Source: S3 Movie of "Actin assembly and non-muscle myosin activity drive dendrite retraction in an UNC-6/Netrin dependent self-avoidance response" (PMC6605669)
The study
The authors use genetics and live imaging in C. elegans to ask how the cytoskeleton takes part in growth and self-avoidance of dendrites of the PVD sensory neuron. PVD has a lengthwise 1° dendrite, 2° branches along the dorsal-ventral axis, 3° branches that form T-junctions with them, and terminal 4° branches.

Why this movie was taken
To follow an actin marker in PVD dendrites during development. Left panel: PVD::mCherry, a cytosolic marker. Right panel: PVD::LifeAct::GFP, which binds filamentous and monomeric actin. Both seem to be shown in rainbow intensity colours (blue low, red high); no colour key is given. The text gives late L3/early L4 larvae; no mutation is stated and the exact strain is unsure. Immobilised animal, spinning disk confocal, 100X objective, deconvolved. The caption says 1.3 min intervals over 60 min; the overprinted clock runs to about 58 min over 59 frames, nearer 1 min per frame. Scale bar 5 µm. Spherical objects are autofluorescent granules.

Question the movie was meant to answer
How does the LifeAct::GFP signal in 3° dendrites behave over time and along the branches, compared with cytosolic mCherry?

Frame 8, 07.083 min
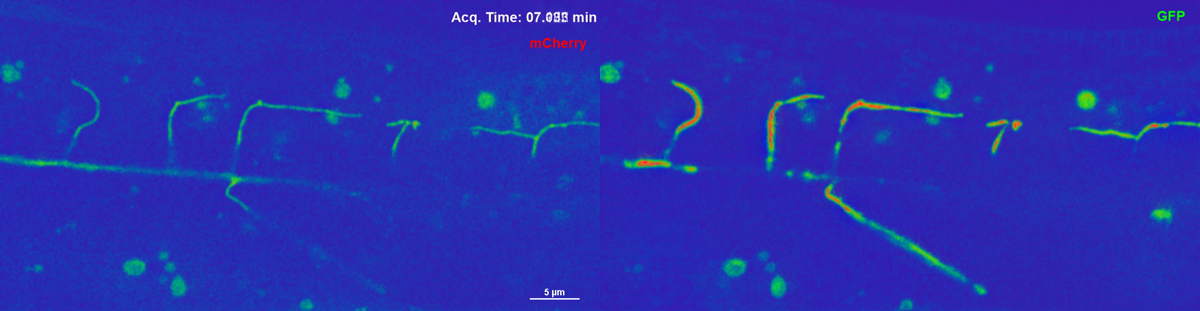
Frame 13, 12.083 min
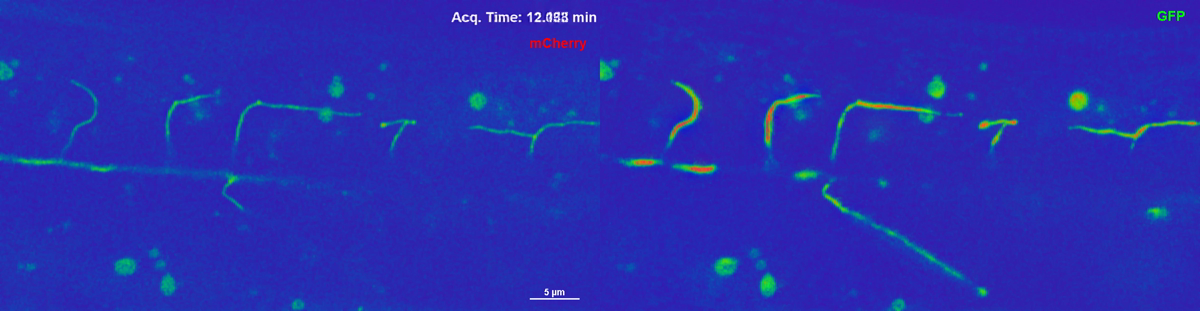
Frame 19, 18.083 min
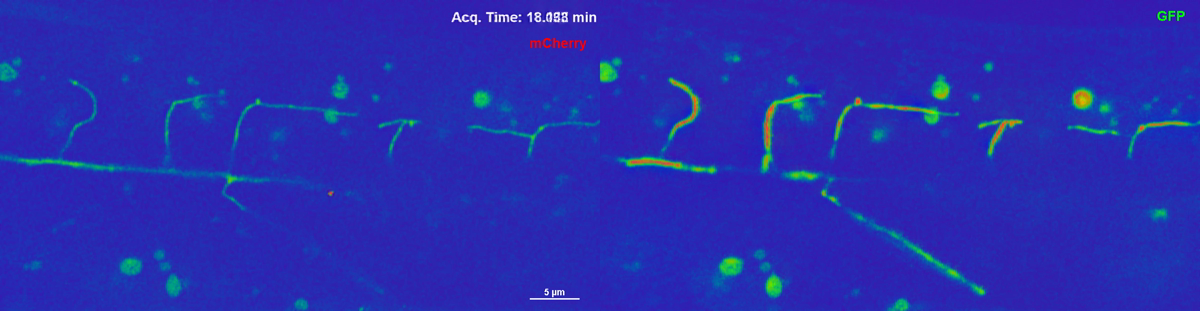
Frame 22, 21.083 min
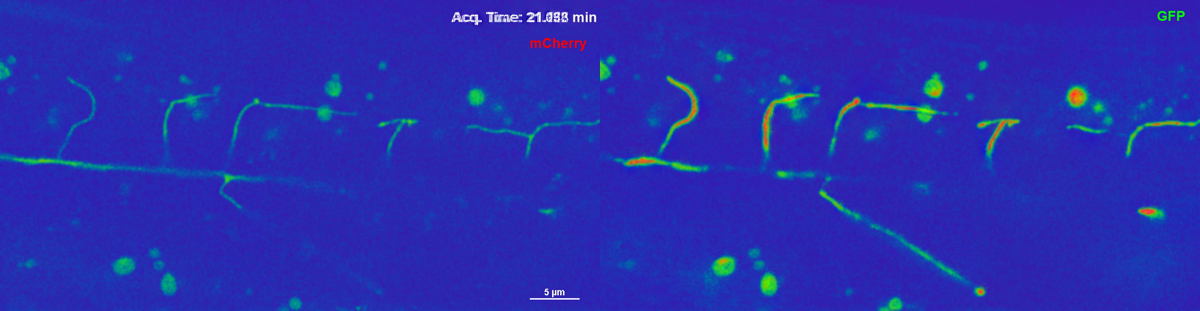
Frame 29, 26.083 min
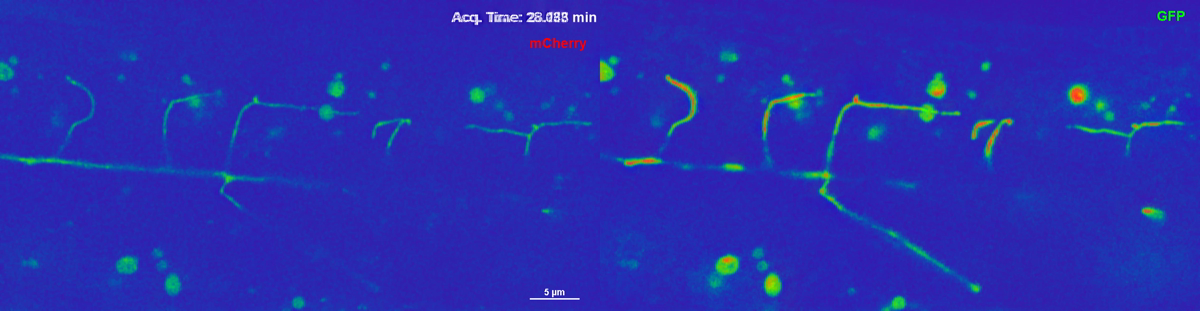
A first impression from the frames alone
The stem base reloads with actin in repeated pulses about 10 to 15 min apart. Seen: LifeAct fills the usually dim stem base around frames 9-10, 18-20 and 32-35, and a weaker continuous signal links stem and 1° dendrite at frame 47. Between pulses the base clears (frames 12-15, 22-27, 39-44), while mCherry continues to mark the stem. Inference: a branch point that fires, clears and refires resembles an excitable actin site with a recovery time more than steady diffusion or one-way delivery. The notes report the episodes but not their recurrence. Four episodes are too few to establish periodicity.

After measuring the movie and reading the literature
Actin refills one dendrite branch base, no rhythm
At the foot of one of three side branches in one worm neuron, the actin signal rose and cleared strongly twice, after a weaker rise in which the volume marker rose nearly as much; this is too few to show a rhythm, and the source paper already plots similar repeated flashes at a branch tip.

What speaks against the claim comes first. At the foot of the L-shaped 2° branch only three LifeAct rises, at frames 9, 20 and 32, pass a common threshold, and the fourth proposed episode does not. The first rise is hardly actin-specific when compared with the frames before it (LifeAct x1.57, mCherry x1.43), so there is one clean interval, 12 min, between two strong rises. A 13 min autocorrelation is marginal (p about 0.02, up to 0.12 with wider lags), uncorrected and at a site picked by eye. No other stem base repeats on a fixed time: 0 of 2 in this movie and 0 of 3 in S4.

What is seen is still real. The two strong rises lift LifeAct 2.8- to 6.9-fold over flanking frames and the LifeAct/mCherry ratio 1.5- to 4.4-fold; enlarged frames show the foot filling and clearing. It is not global focus: mCherry in the 1° dendrite just below is unchanged and other stems do not follow. mCherry at the foot does rise, 1.6- to 2.5-fold around these two events. That could be swelling or GFP bleed-through; depending on the coefficient, the corrected change runs from a 1.46-fold rise to a small fall, and some 1° segments show equal coupling. The display is colour-coded and saturating, and LifeAct also binds G-actin.

Where the signal comes from is open. In the third rise it starts at the foot with a dark gap to the bright stem; in the second the gap is shallow, and the first is ambiguous. Actin in one part of the 1° dendrite tends to rise 2-4 min earlier, whichever rise is left out, but it would not survive correction for seven sites, and the lead on the other side rests on the third rise alone. An excitable site, supply from the parent dendrite and random local assembly all remain possible.

The source paper already reports striking LifeAct fluctuations in this movie and plots a one-hour 3° tip trace with several peaks over near-constant mCherry (Fig 5E). Its still LifeAct images (Fig 4, S3 Fig) and contact traces (S4, S5 Figs) do not address a stem foot over time. Nearest elsewhere are actin-rich swellings in PVD before outgrowth (PMC8290545) and actin blobs that turn at branch points and stall at future branch sites in fly dendrites (PMC6168249).

What remains new is a place: one established stem foot that refilled. Many stems at 10-15 s intervals, with a GFP-only control, a second reporter and Arp2/3 or formin block, are needed before any recovery time or mechanism is claimed.

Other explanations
1. Excitable site with a 10-15 min recovery time (about 10%). For: refiring; foot-first onset in 1 clear case. Against: one clean interval, 0 of 2 other bases in S3 and 0 of 3 in S4 repeat; no perturbation.
2. Supply or moving blobs from the 1° dendrite, a sub-form of the best explanation (about 30%). For: the right 1° segment leads by 2-4 frames, r 0.43-0.56 after leaving out any one rise. Against: 7 sites tested, smallest reachable p about 1/47, so not significant after correction; adjacent right segment p 0.11, further left p 0.87; left near segment loses its lead without rise 3 (r 0.56 to 0.14); no blob followed into the stem; the blob at frames 28-30 moves away.
3. Swelling as sole cause (about 10%; plausible for rise 1, ratio x1.10). Against for rises 2 and 3: ratio x1.5-4.4.
4. Global focus or drift (below 5%): checks. A purely local z-shift of the stem foot is less well excluded (about 5%).
5. Downward extension of the bright stem pool (about 10%). Against: dark gap at frames 30-31. Not excluded for rises 1 and 2.
6. True oscillator (below 5%).

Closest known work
PMC6605669 (source, opened in passages): Fig 5E, recurrent LifeAct peaks at a 3° tip; same marker and time scale, different site.
PMC8290545 (opened in passages), nearest outside the source: PVD swellings, local width increases rich in LifeAct 1-2 min before branching or extension, needing the WAVE complex. Same neuron; fits a joint LifeAct/mCherry rise; differs because those sit at growing sites and are not described as refiring at an established stem foot.
PMC6168249 (opened, passages): fly class IV actin blobs, about 1 µm/min, turn at branch points and stall at future branch sites.
PMC8534399 (opened, passages): LifeAct/GMA enriched at the base of branch points shortly before branching.
PMC4805541 (opened, passages): actin waves widen neurites, 1-2 per hour, cultured neurons.
PMC13538037 (opened, passages): periodic somatic actin waves, 2.6 per hour.
PMC11613958 (opened, passages): PVD LifeAct; nothing on pulsing bases in what I read.
Abstracts only: PMC12516318, PMC5372798.
Left as new: only the location, an existing stem foot that refills, in one stem.

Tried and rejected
Four pulses (three, two strong). Flat mCherry (it rises). Actin-specific rise 1 (ratio x1.10 against before). My earlier '2 of 3 foot-first' (now 1 clear). Lead by the 1° dendrite (does not survive correction; one segment rests on one event). Periodicity (marginal, chosen site). Repeat at other stem bases (none). Bleed-through (unsettled). Global focus and duplicate frames (rejected). S4 arrows corrupt hue conversion for the junction spot; masked there.

